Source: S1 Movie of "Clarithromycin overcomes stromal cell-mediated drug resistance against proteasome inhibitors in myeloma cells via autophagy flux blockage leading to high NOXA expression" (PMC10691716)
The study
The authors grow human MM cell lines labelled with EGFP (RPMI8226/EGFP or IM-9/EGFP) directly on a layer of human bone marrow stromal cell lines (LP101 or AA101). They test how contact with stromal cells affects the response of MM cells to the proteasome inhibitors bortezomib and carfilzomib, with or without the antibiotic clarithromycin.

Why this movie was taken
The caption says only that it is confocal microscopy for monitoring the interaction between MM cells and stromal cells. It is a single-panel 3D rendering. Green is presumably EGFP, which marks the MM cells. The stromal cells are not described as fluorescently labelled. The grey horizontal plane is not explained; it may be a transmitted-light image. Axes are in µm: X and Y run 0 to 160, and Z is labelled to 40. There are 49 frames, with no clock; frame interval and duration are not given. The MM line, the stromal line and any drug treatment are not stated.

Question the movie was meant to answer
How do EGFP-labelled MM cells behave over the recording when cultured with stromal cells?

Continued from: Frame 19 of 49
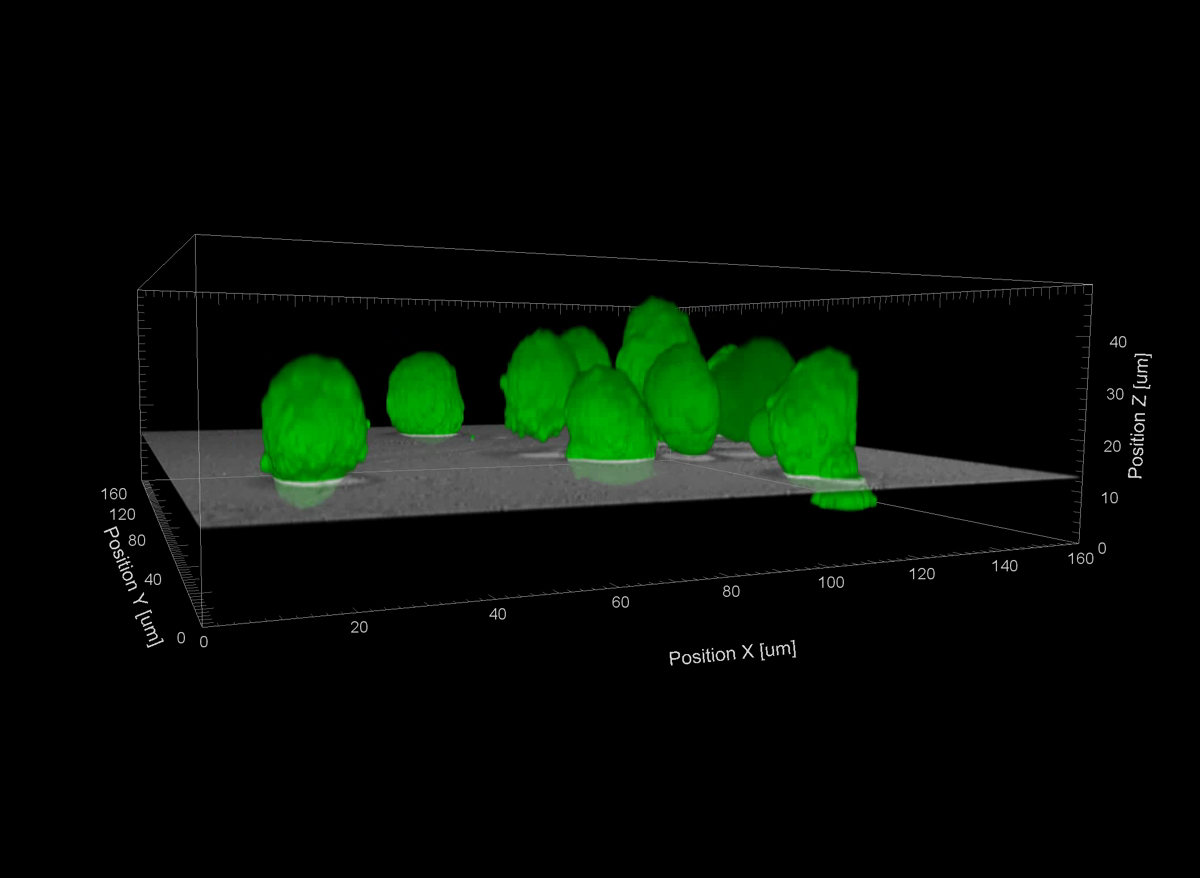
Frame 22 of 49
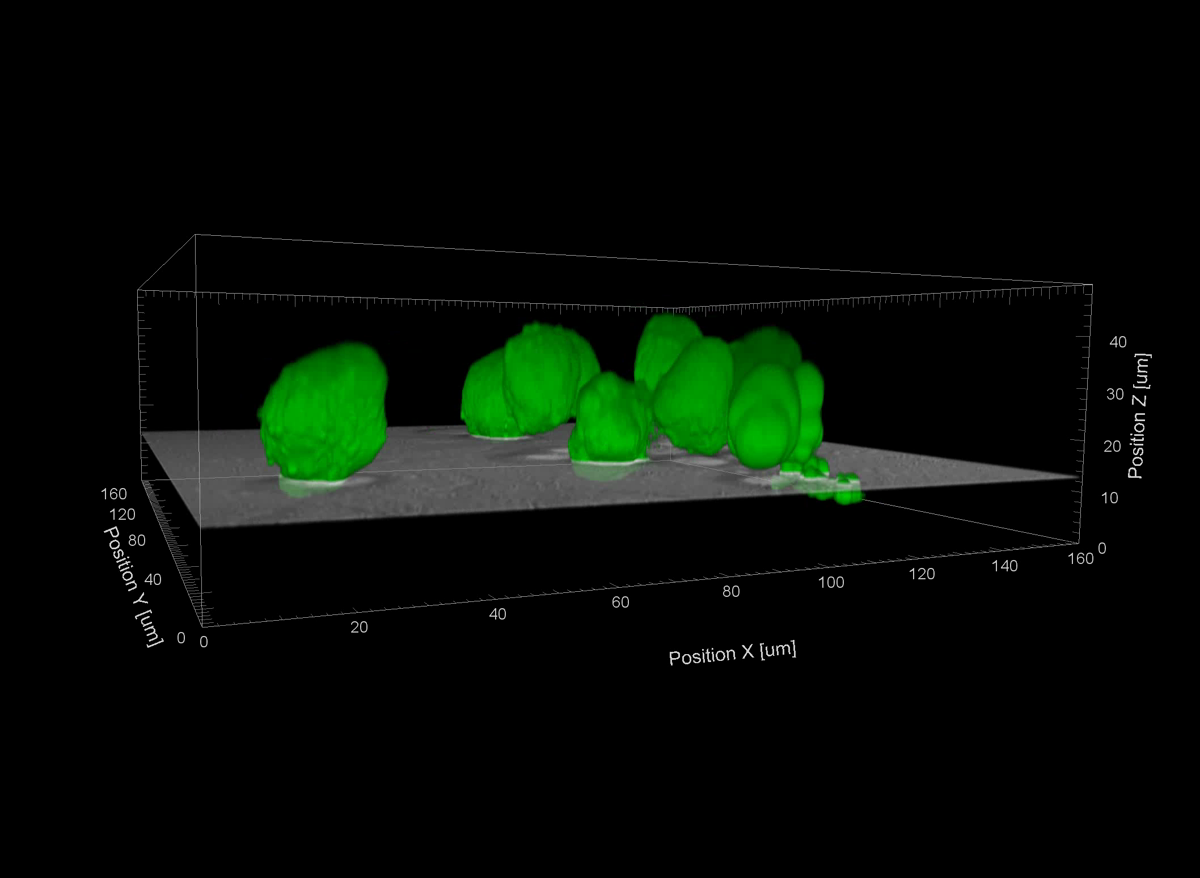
The front myeloma cell abruptly loses its single-cell form in a way that best fits apoptosis. It stands as a cone on its foot, then bursts into large rounded blebs over its whole surface, then resolves into a smooth oval and a narrower lobed body, while the foot breaks into beads. In apoptosis, caspase-activated ROCK1 drives actomyosin contraction that blebs and fragments the cell. The pieces keep their EGFP, so their membranes are probably still sealed. Division with vigorous blebbing is the main alternative, but the cell never rounded up first and the pieces are unequal; a hidden neighbour could also supply one oval. Drug or niche effects cannot be inferred.

The other cells stay motile and whole. The isolated rear cell travels toward the cluster until it overlaps a neighbour in view, though contact is unproven. The lone end cell draws up its underside, narrows its footing, then leans toward the cluster over that anchor, probably through cortical contraction.

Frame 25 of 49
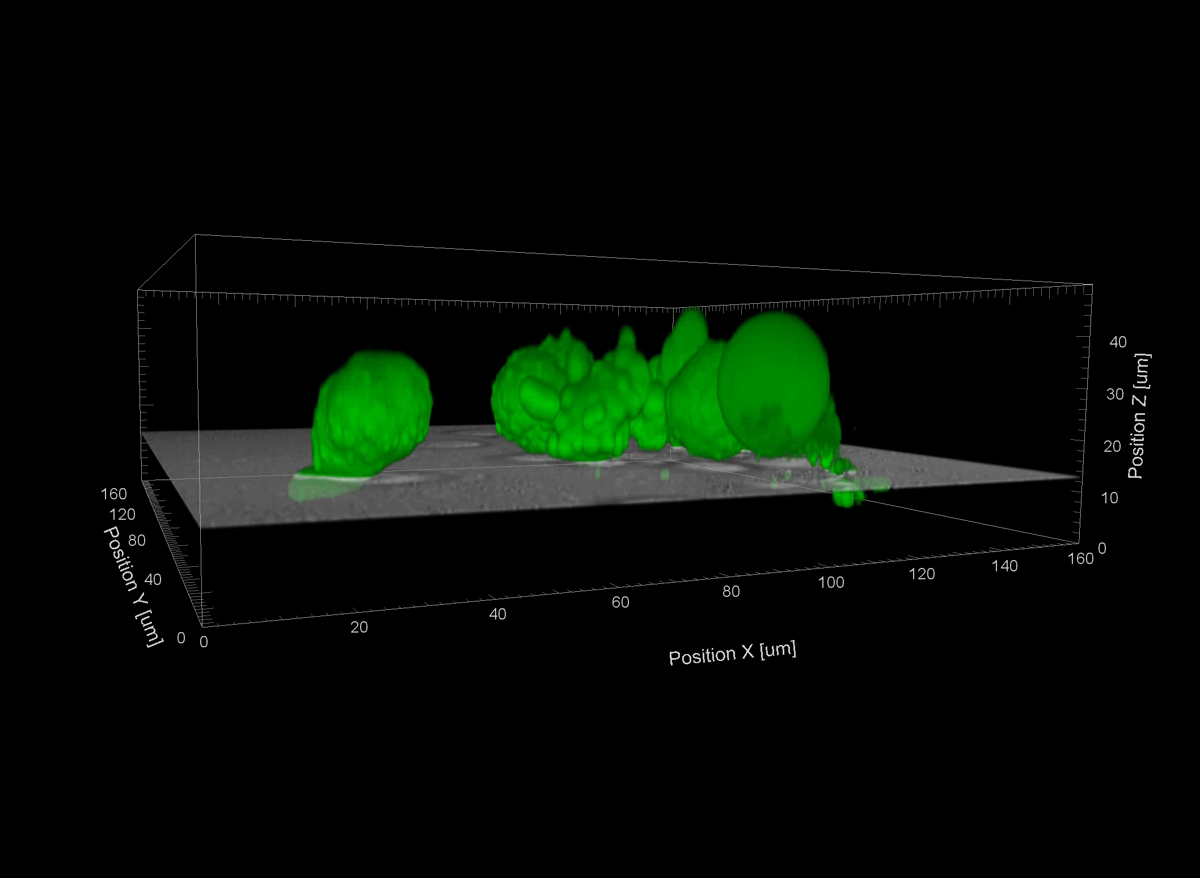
Death-like changes now appear in more than one myeloma cell. The front cell's smooth oval swells over two frames into a large, taut sphere, while ragged, beaded remnants stay near its old foot. This argues against ordinary division and fits ballooning after apoptotic blebbing: failing ion control would draw in water and lift the membrane off its cortex. The sphere still holds EGFP, so it has probably not fully ruptured; merging blebs or a neighbouring cell could add to its apparent volume.

The central myeloma cell prepares and then erupts. It first narrows, loses most of its base below the plane and, one frame before the end, rounds into a smooth, glossy oval with its surface ridges gone, which suggests released adhesion and rising cortical tension. It then breaks out in rounded blebs, as do surfaces around it. Apoptotic actomyosin contraction is the likeliest cause, but overlap hides whether one cell or several are blebbing, so spread between neighbours cannot be claimed.

The lone end cell remains intact and motile. Its body advances toward the cluster while its base, first necked, lengthens into a trailing foot, consistent with contraction against a lasting rear adhesion.

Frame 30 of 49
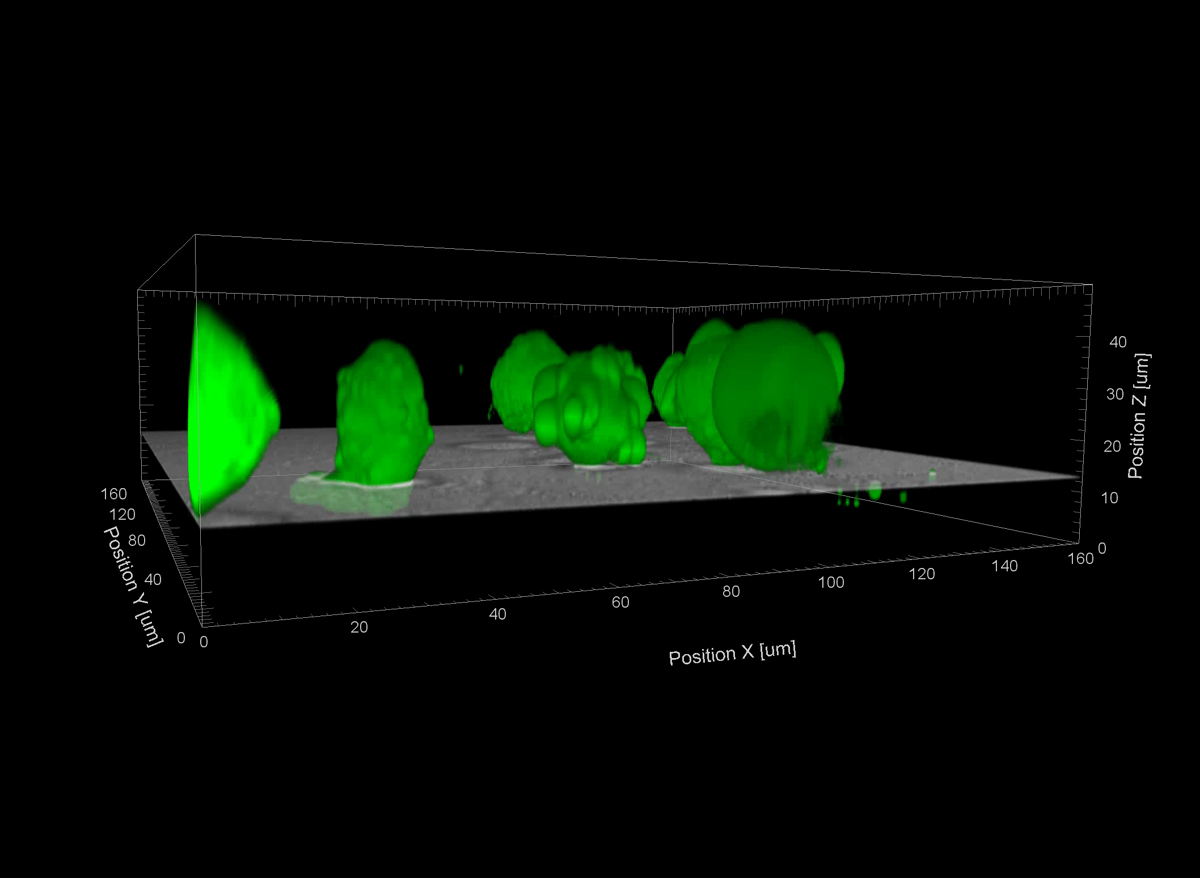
The dying front cell has stalled as a balloon and has not burst. Its taut sphere enlarges slightly and looks dimmer, which fits water entry diluting EGFP, perhaps with slow leakage, while a darker patch low inside may be condensed contents. Its old foot breaks into separate, scattered beads, so that anchor has come apart.

The central cell keeps blebbing: knobs change place and size in every frame, so its cortex is still contracting and its membrane still seals in EGFP. A smooth, rounded neighbour now shows behind it, so my suggestion of several blebbing surfaces probably reflected mainly this one cell.

The lone end cell completes a crawling stroke. It leans toward the cluster and stretches tall over its trailing foot, then stands upright and shorter as its base broadens forward while the old rear edge stays nearly fixed. This suggests new adhesion added ahead of a persistent rear one. Another myeloma cell enters beside it; its bright face is only the volume edge.

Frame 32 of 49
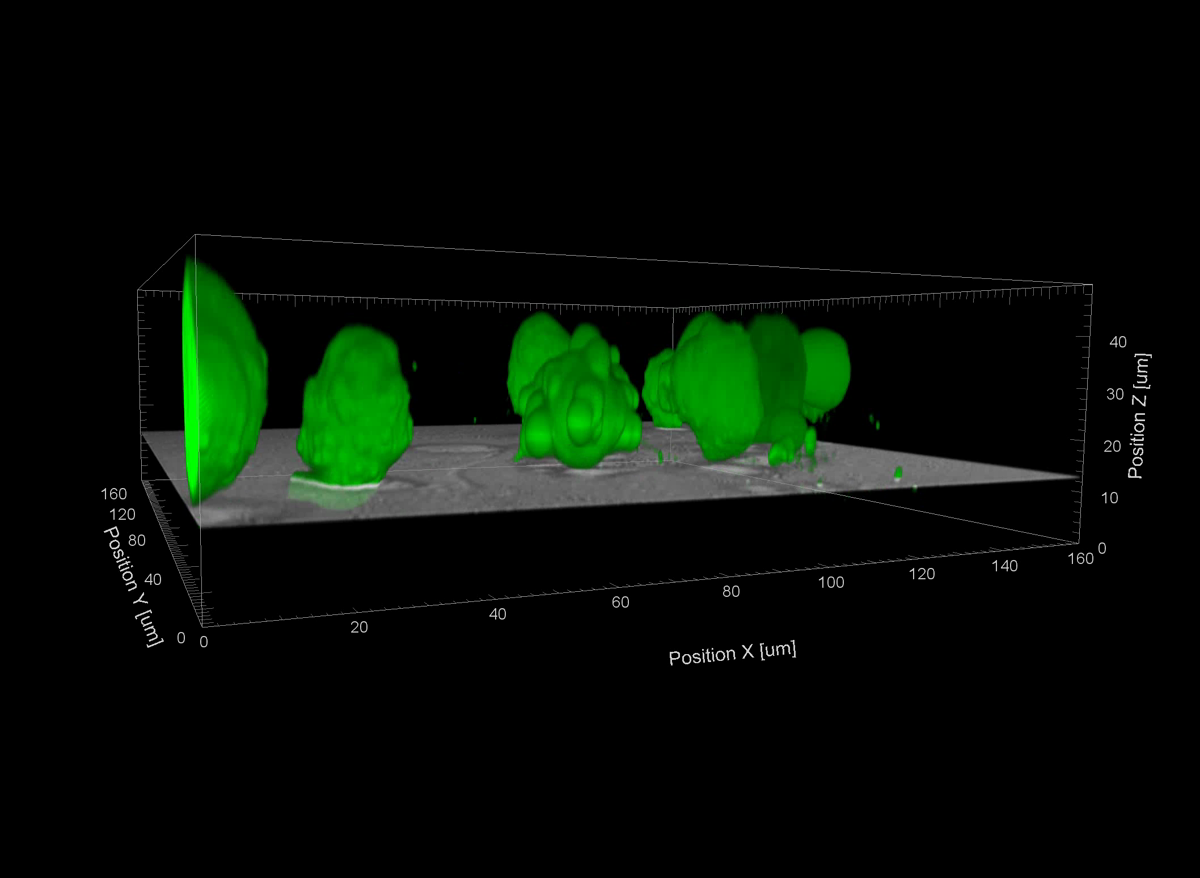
The front cell's balloon abruptly vanishes in the last frame, most likely because its membrane ruptured and let its EGFP escape. One frame earlier it stood whole in front of a brighter cell. That cell is now seen entire, without having moved nearer, and beside it stands only a narrower dim oval set farther back. The oval matches, in brightness, place and base height, a dim, smooth neighbour that stood behind the front cell before it ballooned, so it is probably this neighbour uncovered. A small dim sphere and bright fragments remain at the old base, probably sealed leftovers. In other work, swollen dying cells release cytoplasmic protein in secondary necrosis, partly through NINJ1 (PMC10657445). A sudden shift of the balloon behind the brighter cell is less likely, but not excluded.

The lone end cell reverses, releasing its newer footing while keeping its old anchor. Its body slides back over the foot, whose outer end barely moves, as the base on the cluster side withdraws. So the "completed stroke" I described did not last: as in the front cell before death, the anchor can serve as either end, probably through cortical contraction and cytoplasmic flow. The newly entered cell rounds into a broad dome; contact is not shown.

The central cell keeps remodelling its blebs, briefly pushing up a beaded projection, and its footing looks smaller. This suggests continued contraction with weakening attachment, but not yet rupture.

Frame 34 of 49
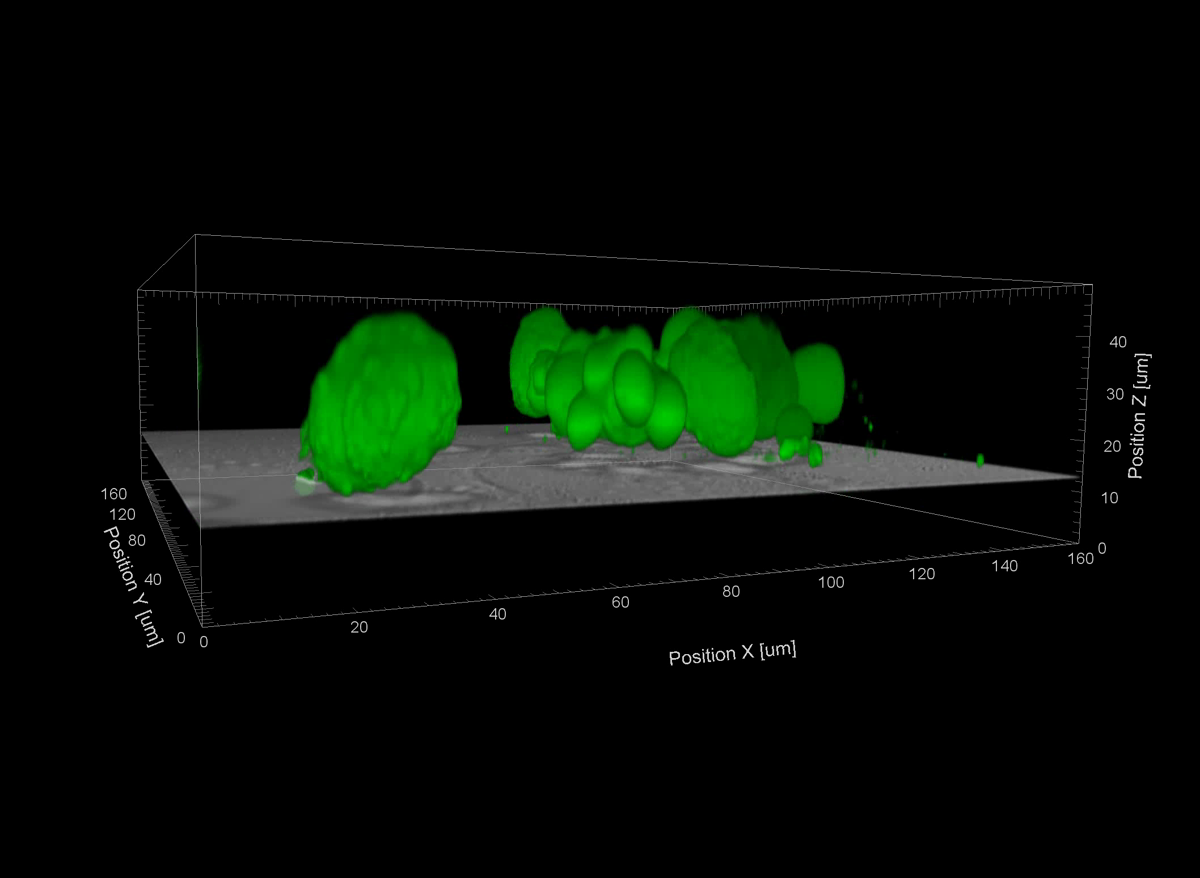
The lone end cell has probably released most of its grip and lifted its body toward the cluster, leaving part of the anchor behind. It first rounds up, shortens and grows knobs over its full footing. One frame later, a large ridged body stands clear of the plane, with only a small EGFP-bearing remnant at the old rear edge. Cortical contraction tearing or thinning the adhesive tail would explain this. The neighbour seems to have left the volume, since only a sliver remains at the edge, but it could instead have moved in front and hidden the lone cell. The body's larger size may reflect closeness to the viewer, so swelling cannot be claimed.

The central cell's many knobs give way to fewer, larger, smooth blebs, its pointed basal tag disappears and its underside clears the plane. This fits later apoptosis, with membrane lifting off a weakening cortex and adhesion lost. The blebs keep their EGFP, so they remain largely sealed. The balloon does not reappear: the bright cell stays fully in view, the dim neighbour stands whole behind it, and a small dim sphere with bright fragments persists where the front cell stood. That supports rupture, with only sealed leftovers remaining.

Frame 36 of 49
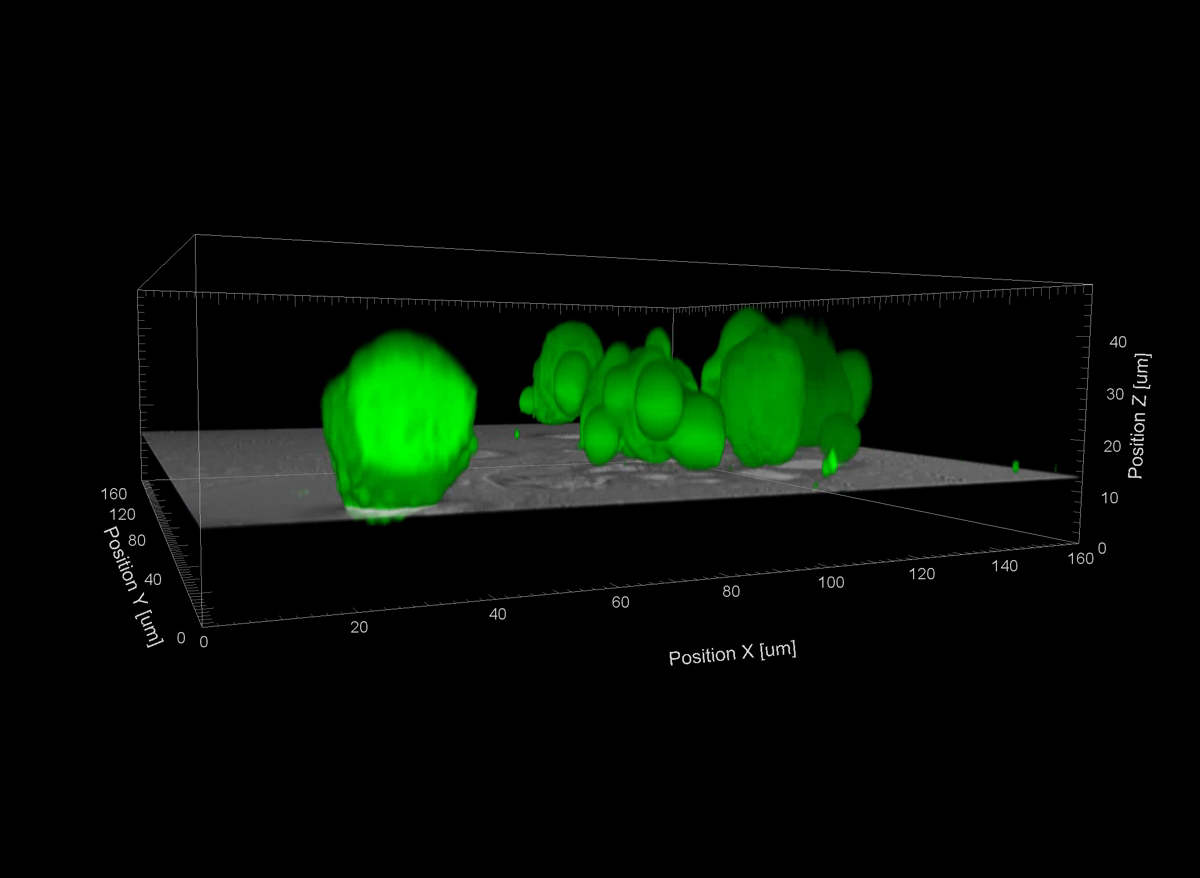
The lone end cell is probably regaining a foothold after letting go. Its body first hangs clear of the plane with a knobbed underside, then becomes shorter and settles, pushing a broad base with small beads below the plane. Renewed adhesion or simple sinking could both do this. Its bright face is the volume edge cutting it, which supports closeness as the reason it looked large. The remnant at its old anchor fades almost completely, as a torn-off adhesive tail might. The neighbour could still be the cell now in view, so identity is not certain.

The central cell's blebs stay few, smooth and sealed, and one near its base swells, consistent with membrane lifting off a failing cortex. The cell behind now bears a smooth rounded bulge and then a second small knob, so it may be starting to bleb, although the larger bulge could belong to the central cell. The dim neighbour and the front cell's small leftover sphere persist. The farthest rear cell, smooth and rounded, loses roughly a fifth of its brightness, through EGFP leakage or by leaving the volume. Most of the cluster shifts together with a loose speck, so drift or flow is likelier than coordinated migration.

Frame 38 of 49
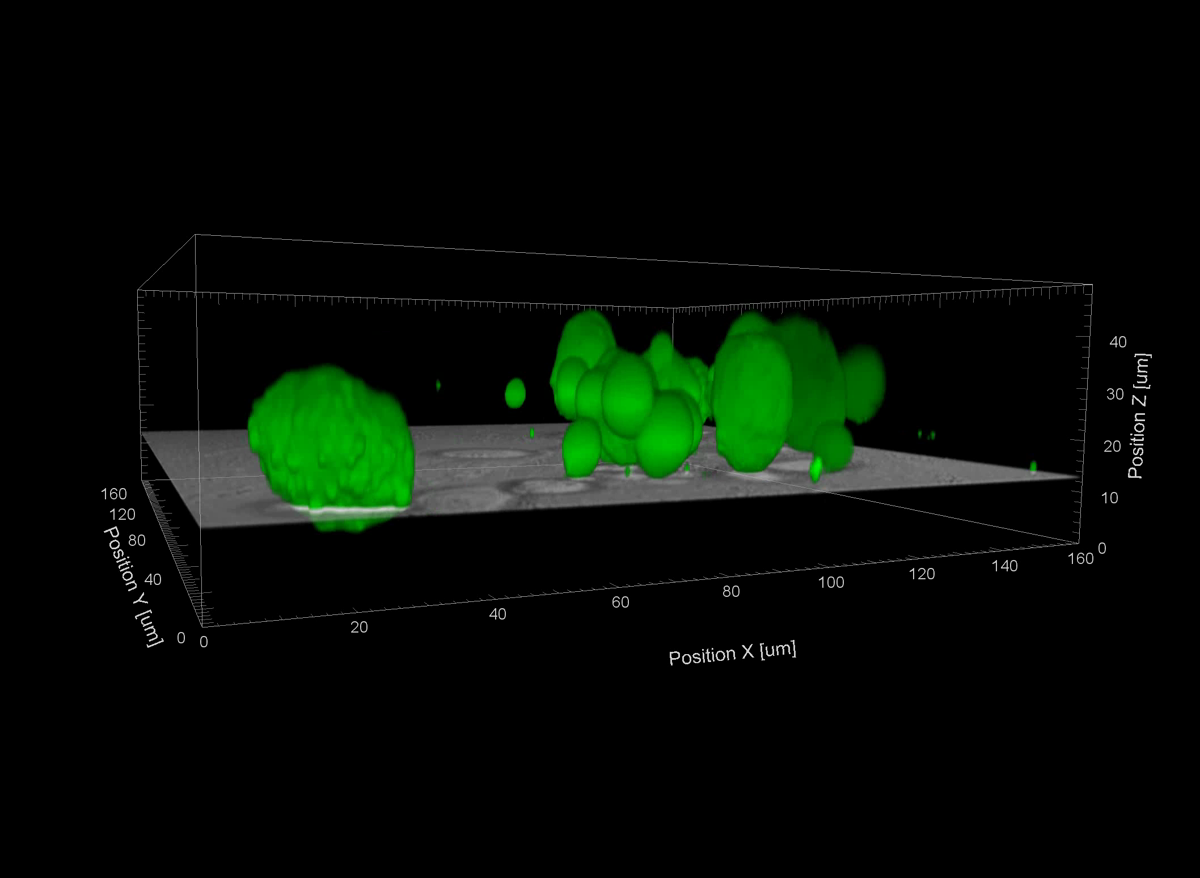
The lone end cell moves away from the cluster with its base travelling along, so any foothold it regained is not a fixed anchor like its earlier one. Its bright cut face disappears as it comes fully inside the volume. It then lowers and leans outward over its base, while the part below the plane deepens. Contractile crawling on short-lived adhesions could do this, but so could rolling or settling after detachment. Its many small knobs suggest cortical contraction; its retained bulk and EGFP argue against rupture.

The cell behind the central one has probably shed a bleb. Its small side knob becomes a separate, sealed sphere that stays nearly in place as the cell shifts toward the central group. That strengthens the case for early apoptosis, though a free fragment leaving contact is possible.

The central cell's large blebs rearrange but stay smooth and sealed, with small beads now beneath them. The small dim sphere left by the front cell persists at its old base, in front of the dim neighbour.

